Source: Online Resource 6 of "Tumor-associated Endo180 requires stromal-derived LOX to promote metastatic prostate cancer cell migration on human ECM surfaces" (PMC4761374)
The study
The authors film three human metastatic prostate cancer cell lines (PC3, VCaP and DU145) on different surfaces: tissue culture plastic, commercial type I collagen, and cell-free matrices laid down by human fibroblasts or bone osteoblasts. They compare how the cells move, and test the roles of a collagen receptor, Endo180, and of the matrix crosslinking enzyme lysyl oxidase.

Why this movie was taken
It is one of twelve movies comparing the three lines on the four surfaces. It shows unmodified DU145 cells, a line from a brain metastasis, on wells coated with rat-tail type I collagen (50 µg/ml in the coating solution). Cells were seeded sparsely in a 96-well plate and left to adhere before filming. Single panel, greyscale transmitted light, no fluorescent marker. The caption gives 2 frames per hour for 24 h, played at 6 frames per second; this file has only about 22 frames, so the real interval or duration is uncertain. No clock or scale bar is visible in the frames supplied.

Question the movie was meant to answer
How do DU145 cells move on collagen, in groups or singly, and what shapes do they take as they move?

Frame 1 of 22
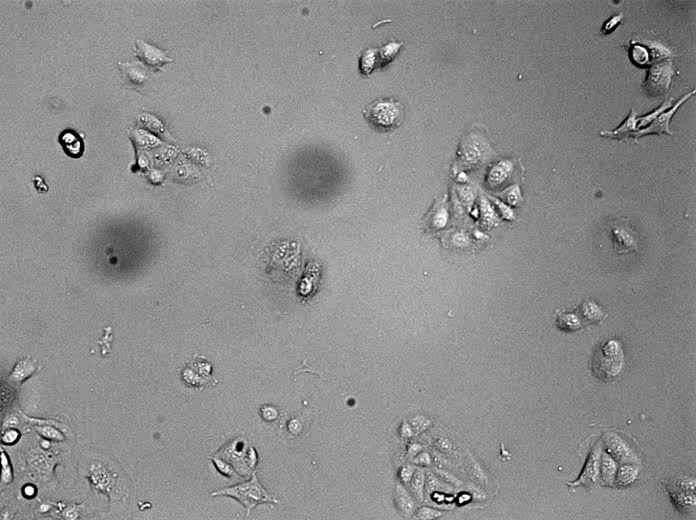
DU145 cells are carcinoma cells that keep part of their epithelial character, and here they sit on a thin collagen I coat, free to crawl alone or hold on to neighbours. In other work, DU145 junctions contain both E- and P-cadherin, and losing P-cadherin, not E-cadherin, breaks the cells apart (PMC2910720); prostate cancer cells, DU145 among them, use α2β1 integrin to grip collagen (PMC6126696). A crawling cell pushes out an actin-driven lamella, anchors it through integrins and pulls its rear forward by myosin contraction, while junctions can couple that pull between neighbours. The movie tests which wins on collagen, cohesion or individual movement, and what shapes result.

The cells have already attached and mostly spread, and both modes of organisation are present. Several islands of roughly four to a dozen cells lie in close contact; in the enlarged island, outer cells extend thin, flat lamellae onto bare collagen, while some inner cells are narrow and wedged together. Elsewhere, single cells and pairs are mostly rounded or oval with a thin skirt, but a few near the upper right and below a small group are drawn out into spindle or star shapes. Scattered bright, rounded cells could be dividing, poorly attached or dying. One frame cannot show whether the islands came from seeded clumps, division or cells meeting, nor whether they move.

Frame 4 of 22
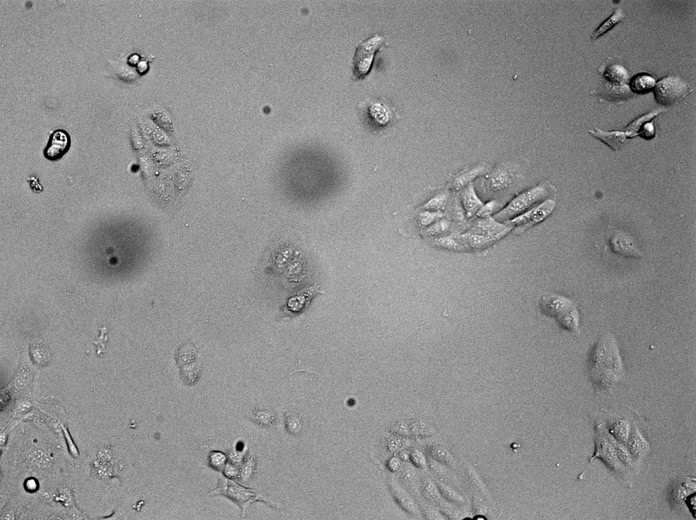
The islands hold together while they reshape, and division is adding cells to them. In the large central island, a cell at the outer margin rounds up, splits into a blebbing pair, and by now small, flattened cells occupy that edge, probably its daughters. Mitotic cells typically loosen their integrin adhesions and stiffen their cortex, then respread; here they rejoin the group. A member of the upper-left pair also rounds and divides, as does a cell in the small lower group, so at least some of the earlier rounded cells were probably mitotic.

The central island meanwhile stretches sideways: cells on its right elongate side by side, their broad lamellae facing bare collagen, while gaps open behind them. Outward traction probably pulls against junctions that mostly hold. The upper-left island instead draws in its side lobe and becomes a smooth oval. Single cells and pairs change shape but travel little, and one spindle-shaped cell near the upper right has rounded, possibly entering mitosis.

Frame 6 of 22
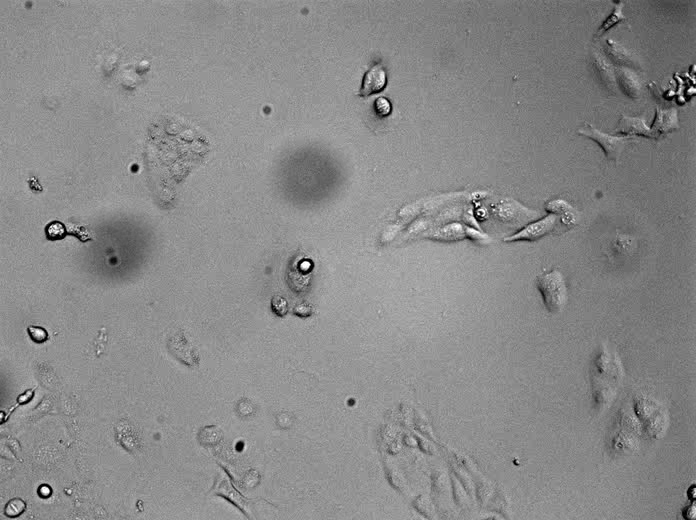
The central island is under enough traction to break some contacts while others re-form. Its two leading cells pull away, joined to the rest at first only by a thin bridge along the lower margin. That bridge then parts, but the broad granular cell behind spreads forward to touch them again. One leader keeps a tapered, unattached rear, and the other turns across the front. So cohesion here looks dynamic, with contacts exchanged, probably as contractile pull exceeds junction strength locally.

Turnover continues within the groups. Below the small central pair, a spread cell rounds up and is replaced by two small cells, most likely a completed division, and a member of the pair then rounds. Near the upper right, a rounded cell breaks into strings of blebs that gather into a beaded cluster, which could be vigorous cytokinesis or apoptosis; its neighbours respread, and those below form a star-shaped chain. Inside the central island, a blebbing body appears and is still beaded one frame later, so it could be a dying cell.

At lower right, a single cell and a small group close the gap between them, so islands may also grow by meeting.

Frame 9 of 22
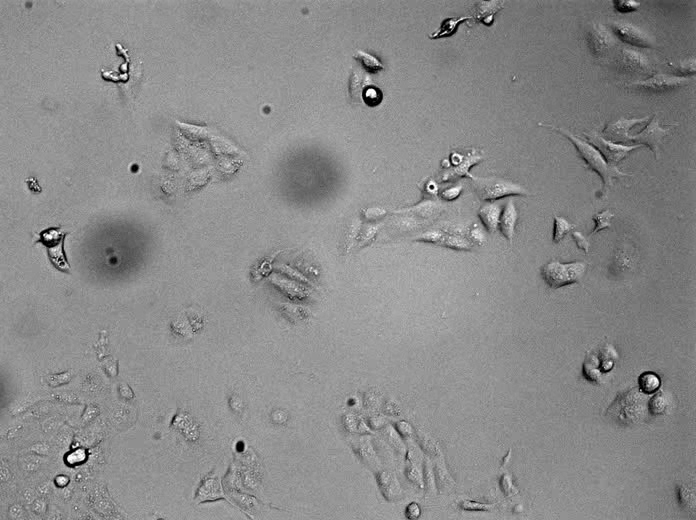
The islands are migrating as units, and division helps decide where they hold. The upper-left island moves about one cell length toward the central island and the bottom island advances somewhat further up and to the left, both with neighbours still in contact. This suggests junctions coordinate traction across many cells.

The central island does lose its leaders. One stays tethered by a thin strand, then that link disappears while two cells at the island's front round up, probably in mitosis. Rounded cells grip the collagen weakly, so this may have helped the break. By now small paired and tapered cells, probably daughters, respread at that front, while the leaders' remnants lie apart as small angular cells. The island's other end creeps the opposite way.

Near the upper right, the beaded cluster gives way to spread cells, and a beaded cell in the upper pair becomes two, so vigorous blebbing there fits cytokinesis. The blebbing body inside the central island differs: it stays beaded for two more frames, and small round hollow bodies then sit on the front cells, so a dying cell, perhaps engulfed by neighbours, is more likely. The lower-right groups touch and then part, so meeting does not guarantee fusion.

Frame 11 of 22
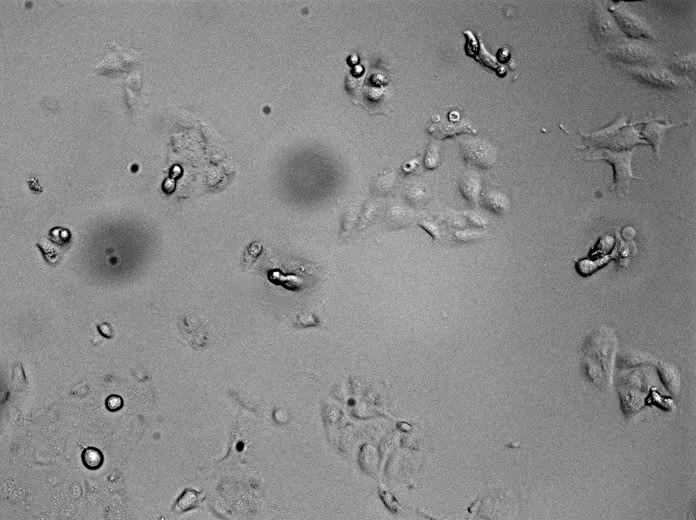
Cohesion now wins back ground at the central island, and a spindle cell shows how an individual moves on collagen. The small cells at the island's front, probably daughters, broaden into flat ovals that keep contact by edges or short bridges. The island opens into a ring around an apparently cell-free patch, suggesting that outward crawling stretches the sheet without fully breaking it. The stray angular cells beyond gather with their granular neighbour into a compact, contracted cluster.

In the star-shaped chain, the long cell's tail tip stays anchored while the tail thins, then the tail withdraws and leaves small fragments. Myosin pull probably outlasted the tail's membrane before all its integrin grips released.

Division continues within groups. Fresh doublets appear in the upper-left island and the small central group, whose other members separate, and in the upper pair's group a large rounded cell bursts into blebs and gives way to doublets. The beaded cell at upper left respreads, supporting mitotic blebbing over apoptosis. At lower right several rounded, blebbing cells appear together and mostly flatten, leaving one beaded body. The lower-right groups again lie side by side, while the bottom island widens and edges left.

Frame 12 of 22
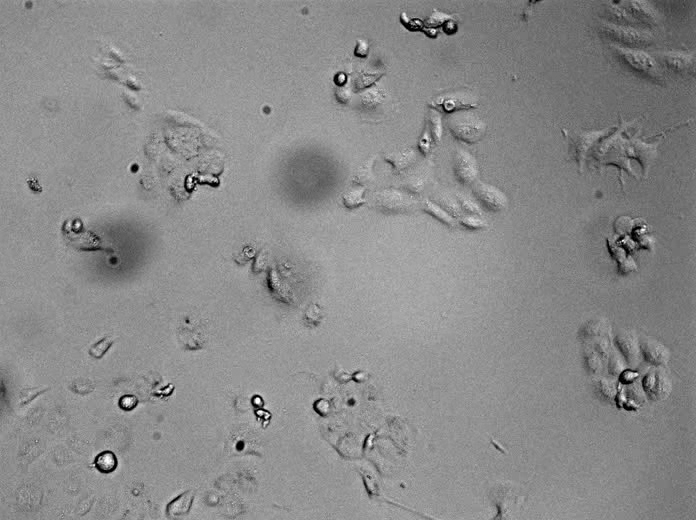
The DU145 islands now advance by shifting cells together and refilling their contacts. The central island moves upward as a unit: its cap cell flattens along the leading side, a slender cell and the small dark-centred cell line up into a strand behind it, and the ovals on the other flank draw closer end to end. The central patch persists, so junctions and thin bridges are probably carrying traction around a ring rather than through a closed sheet.

The two lower-right groups have lost the clear slit between them and form a single compact cluster. Meeting can therefore lead to merging after earlier separation, although whether this lasts is unknown.

The star-shaped chain pulls in its downward arm and becomes a compact group edged with fine spikes, probably retraction fibres left at collagen grips. Below the bottom island, a spindle cell trails a long thin process. In the small central group, the rounded doublet gives way to flatter, elongated cells, consistent with respreading after division.

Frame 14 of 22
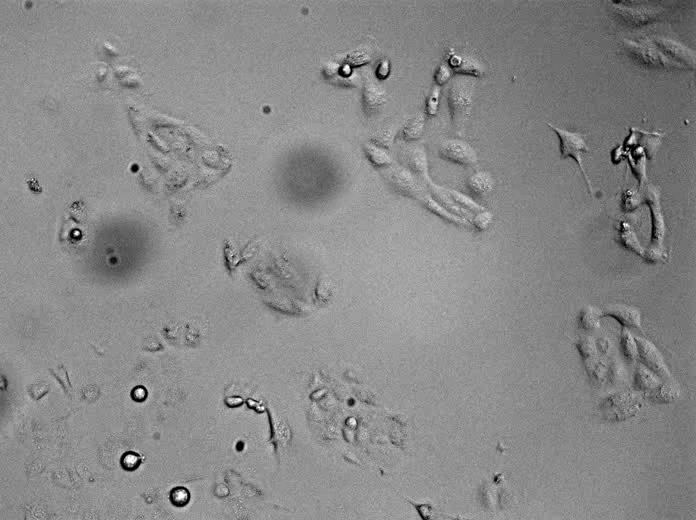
DU145 cells exchange partners here, with single cells breaking out as others are recruited. The compact star-shaped group splits: one member stays linked by fine strands while its neighbour rounds, then sits alone with a long, thin rear. The rest meet the contracted cluster below and are pulled into a chain with a loop, perhaps because contractile pull shifted towards the new contacts.

The spindle cell below the bottom island, which had been drawn along behind it, reverses: it stretches, lets go of the island's edge and apparently shortens to a point further back along its own trailing process. The collagen grip at the process tip probably outlasted the hold on the island. Conversely, a single cell beside the small central group elongates, touches it and joins its edge.

The central island's cap keeps advancing, but its outer flank opens between two ovals as rear cells elongate side by side, suggesting uneven traction. The merged lower-right island stays together while gaps open inside. In the upper-left island, the beaded pair flattens into pointed cells and then integrates, supporting respreading after division, and the island sends a lobe toward the small cluster above it.

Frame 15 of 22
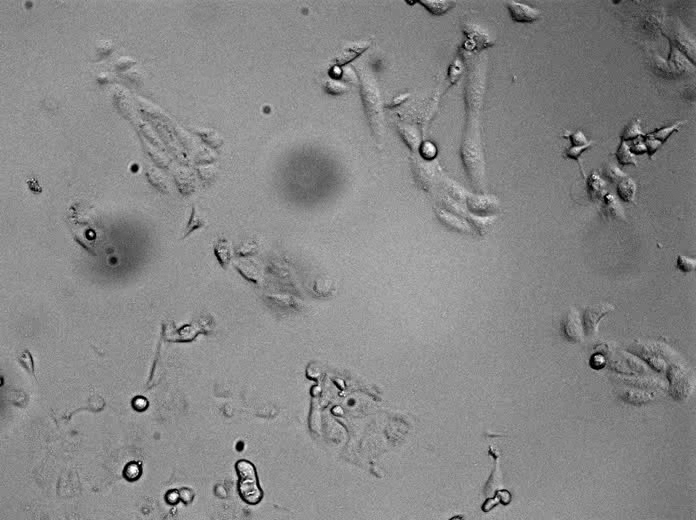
DU145 cells pull their groups into long strands here, and some contacts hold while others give way. On the central island's open flank, the upper two ovals are replaced by one long strand with two thickenings where they lay, running from the cap to the compact rear, so the gap is bridged again. Opposing traction at the two ends probably drew the two cells out end to end. The upper-left island also narrows and lengthens, its cells now aligned side by side, and its leading lobe reaches the small cluster left by the dividing upper-left pair. A small angular cell is left free just below it, probably one that was at its lower tip.

Elsewhere cohesion fails: the looped chain breaks into a spiky upper cluster and a looser lower one, and two cells stand apart from the lower-right island, so that merger was only partly stable. The lone star-shaped cell is replaced by two small cells above a thin process, most likely a division with the old tail still anchored. New rounded cells in the central and lower-right islands suggest mitosis. So much changes in one step that the order of events is lost.

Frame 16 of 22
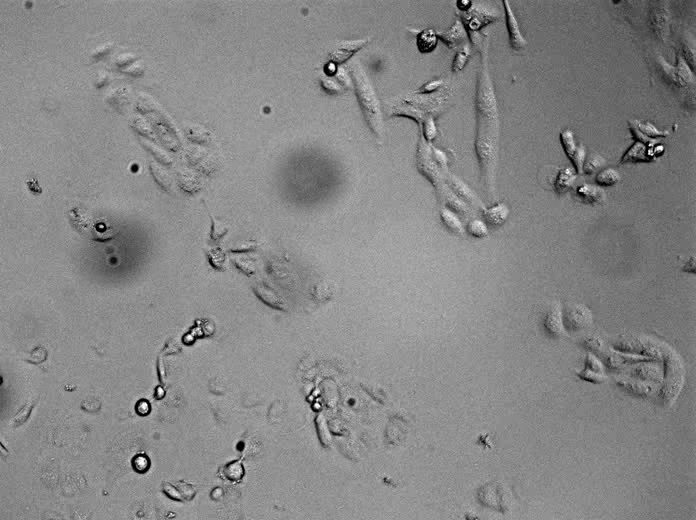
The DU145 strands mostly hold while single cells and new daughters are taken back into groups. In the central island, the long strand still joins cap to rear and still has two thickenings, but it tapers at both ends, and cells at its lower end become rounder and more compact, suggesting sustained tension there. The fine link from the other arm to the cap is lost, so that arm's upper cell now ends in a taut, concave edge and the long strand is the main remaining bridge. In that gap a dark, rounded cell with a blistered surface has appeared, tethered to the cap's neighbours; it may be dividing or dying.

Recruitment continues: the angular cell left below the upper-left island reaches the small central group, still trailing a thin process. The two small cells above the old tail lengthen and meet the loose cluster below, forming a rosette.

Rounded cells in the central and lower-right islands give way to small paired cells in contact with their groups, supporting the earlier reading of mitosis. The lower-right island stays cohesive, with an outer cell curved along its flank.

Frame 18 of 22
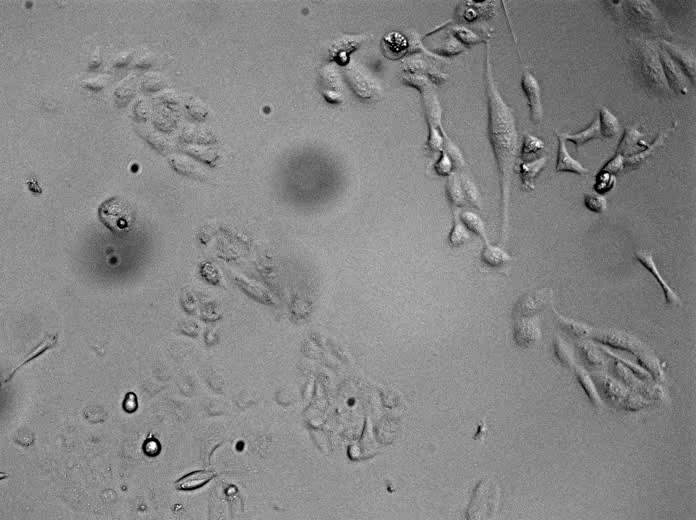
The central DU145 island is being stretched further without breaking. Its lowest cell creeps outward behind a small flat lamella, and the long strand's two thickenings draw together into one thick body with two thin processes, so the two cells have probably slid over each other or merged. The other arm draws out into a beaded chain with narrow necks, but its upper end contracts upward and regains contact with the cap's neighbours, closing the ring again. The dark rounded cell there swells inside a clear bubble filled with coarse granules and does not divide, so it is most likely dying, though it stays attached and is carried along.

The upper-left island has fused with the small cluster above it into one continuous sheet. The rosette, by contrast, disperses: two cells crawl up to the strand, others join the spiky cluster, and angular cells remain between them. Single cells also travel here. One moves down past the cap trailing a very long, thin tail, probably still gripping collagen, and a bipolar cell appears near the lower-right island.

Below the small central group, rounded doublets give way to four small, flat cells, consistent with division and respreading. The lower-right island keeps a pair on a thin tether.

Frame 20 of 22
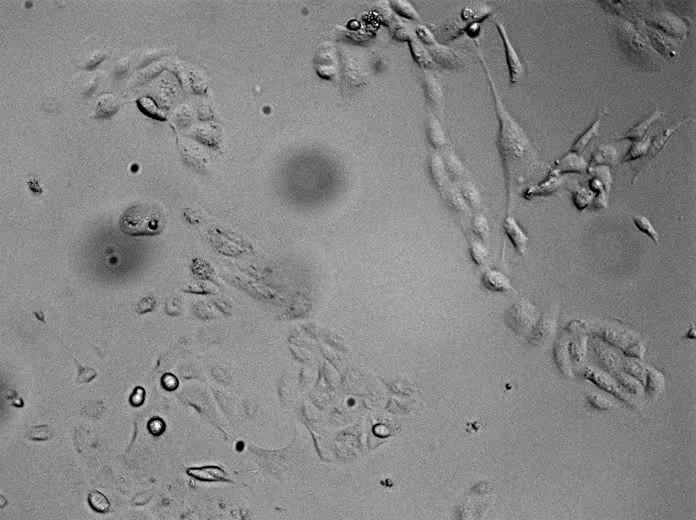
The central DU145 island's tip closes on the lower-right island mainly by its own advance. Its lowest cell loses its thin neck to the beaded chain, but the chain smooths into a file of flatter ovals and reaches it again as that cell descends by about one cell length. The pair beside the lower-right island loses its tether but hardly moves, and the tip cell now points a fine process toward it. The parent island tightens, consistent with contractile junctions. Above, the arm, the cap's neighbours and the upper pair's descendants now form one continuous band, with the shrunken granular cell still among them.

The strand's thick body widens into a lamella facing the scattered angular cells, which rejoin the spiky cluster as one branched group.

Single cells remain spindle-shaped, but their tethers can draw them back. The cell with the very long tail recoils toward the cap, so its tail tip had kept its hold. The bipolar cell thins to a fine dumbbell whose two ends part, leaving one short cell and another at the edge of view; late division or two touching cells would explain this. A newly dark, compact cell in the upper-left island may be entering mitosis, and the bottom island's upper end reaches almost to the small central group.

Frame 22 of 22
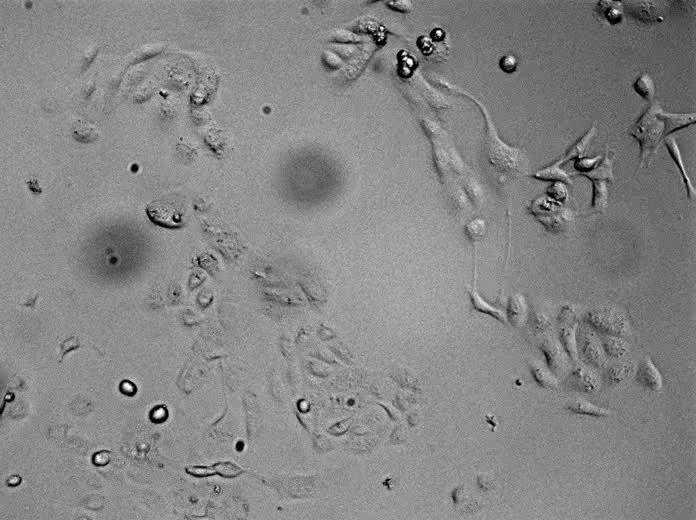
The lower-right DU145 island now captures cells from the central island's tip. The island broadens toward the nearby pair and takes it back, while the slender cells at the tip reach its edge. The chain behind then shortens upward, leaving its last rounded cell joined to a slender tip cell by one thin thread. Contraction has probably outpulled these junctions without quite breaking them. The long strand changes its upper anchor: that process leaves the cap with a frayed tip and now curves to the upper end of the other arm, while the lower process thins to a beaded thread and a fine point still meets the spiky cluster.

Rounding near the cap has mixed causes. A bright doublet at the arm's top could be a division, but one sphere was already round two frames earlier and the granular cell persists, which fits death better. The long-tailed spindle cell is apparently replaced by a lone sphere, of unknown fate. In the upper-left island the dark compact cell gives way to flatter cells and the sheet opens into an arch, while the small central group separates into two pieces.

Overall, DU145 cells on collagen move mainly as cohesive but remodelling groups, broad-edged or strung into chains, with spindle or star-shaped single cells leaving and rejoining them.

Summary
DU145 cells probably crawl on collagen by pushing out lamellae, gripping through integrins and contracting, while junctions pass that pull between neighbours. None of these molecules is labelled here. Times are given as frames: 22 frames span 10.5 h at the stated rate, or about 24 h if the full duration was sampled. The longer span is likelier, because the lower-right groups roughly double in cell number between frames 6 and 22, implausibly fast for 8 h.

At frame 1 islands, pairs and single cells are already attached. By frames 4–6 the central island stretches, divides and exchanges contacts; by frame 9 it has lost its leaders, while the upper-left and bottom islands shift with most neighbours together. From frames 11–12 the central island opens into a ring, and by frames 15–16 a long strand, probably two cells drawn out end to end, joins its two ends. The upper-left island turns back and fuses with a small cluster by frame 18. The lower-right groups touch, part, merge by frame 12 and partly loosen by frame 15. Single cells leave and join groups throughout. At frames 20–22 the lower-right island takes in cells from the central island's tip as the chain behind contracts upward, leaving thin threads.

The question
This movie answers the question partly. DU145 cells on collagen move mainly in groups, as broad islands (frame 9, upper left and bottom) or as chains and rings (frames 14–16), but the groups keep breaking and re-forming. A minority move singly, usually as spindle or star shapes with long thin processes (frames 14, 18, 20), and some rejoin a group. Cells inside islands are mostly flat and oval; those under apparent tension elongate.

The shapes are clear. The balance of modes is less so, because long intervals lose cell identities, division enlarges groups, and single-cell speed was not measured. In the companion movie of DU145 on plastic, cells also form cohesive islands but shift less: cell-covered ground four frames apart overlaps by about 0.6 there and 0.4 here. One movie of each surface cannot show that collagen causes this.

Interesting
1. Division may weaken contacts locally. Cells at the central island's front rounded (frame 8) in the same step that its last leader came loose, and probable daughters respread there at frame 9. Mitotic rounding might release traction or junctions. Confidence is low, since this is one coincidence. Test: image labelled nuclei with E- and P-cadherin every few minutes (P-cadherin matters more for DU145 cohesion, PMC2910720), and compare breakage with and without blocked division.

2. A stretched strand may hold a group together. It bridges the ring at frames 15–16 with two thickenings, gathers into one body by frame 18, and swaps its upper anchor from the cap to the other arm by frame 22. Two cells overlapping or merging could explain this. Confidence is moderate that two cells enter it, low for load-bearing. Test: label membranes and nuclei, then cut the strand by laser and measure recoil.

3. Long processes may pull single cells back. The spindle cell below the bottom island returns along its trailing process (frames 12–14), and the long-tailed cell recoils toward the cap (frames 18–20). Confidence is low to moderate, as identities are inferred. Test: track labelled cells with paxillin imaging, and sever processes or inhibit myosin.

4. Rounding has two meanings here. Cells followed through division are usually spherical for one frame, but two spheres at lower left stay round from frame 10 to the end, and a granular cell near the cap does so from frame 16, probably dead or dying. Confidence is high for the persistence, moderate for death. Test: add a death dye and a nuclear label.

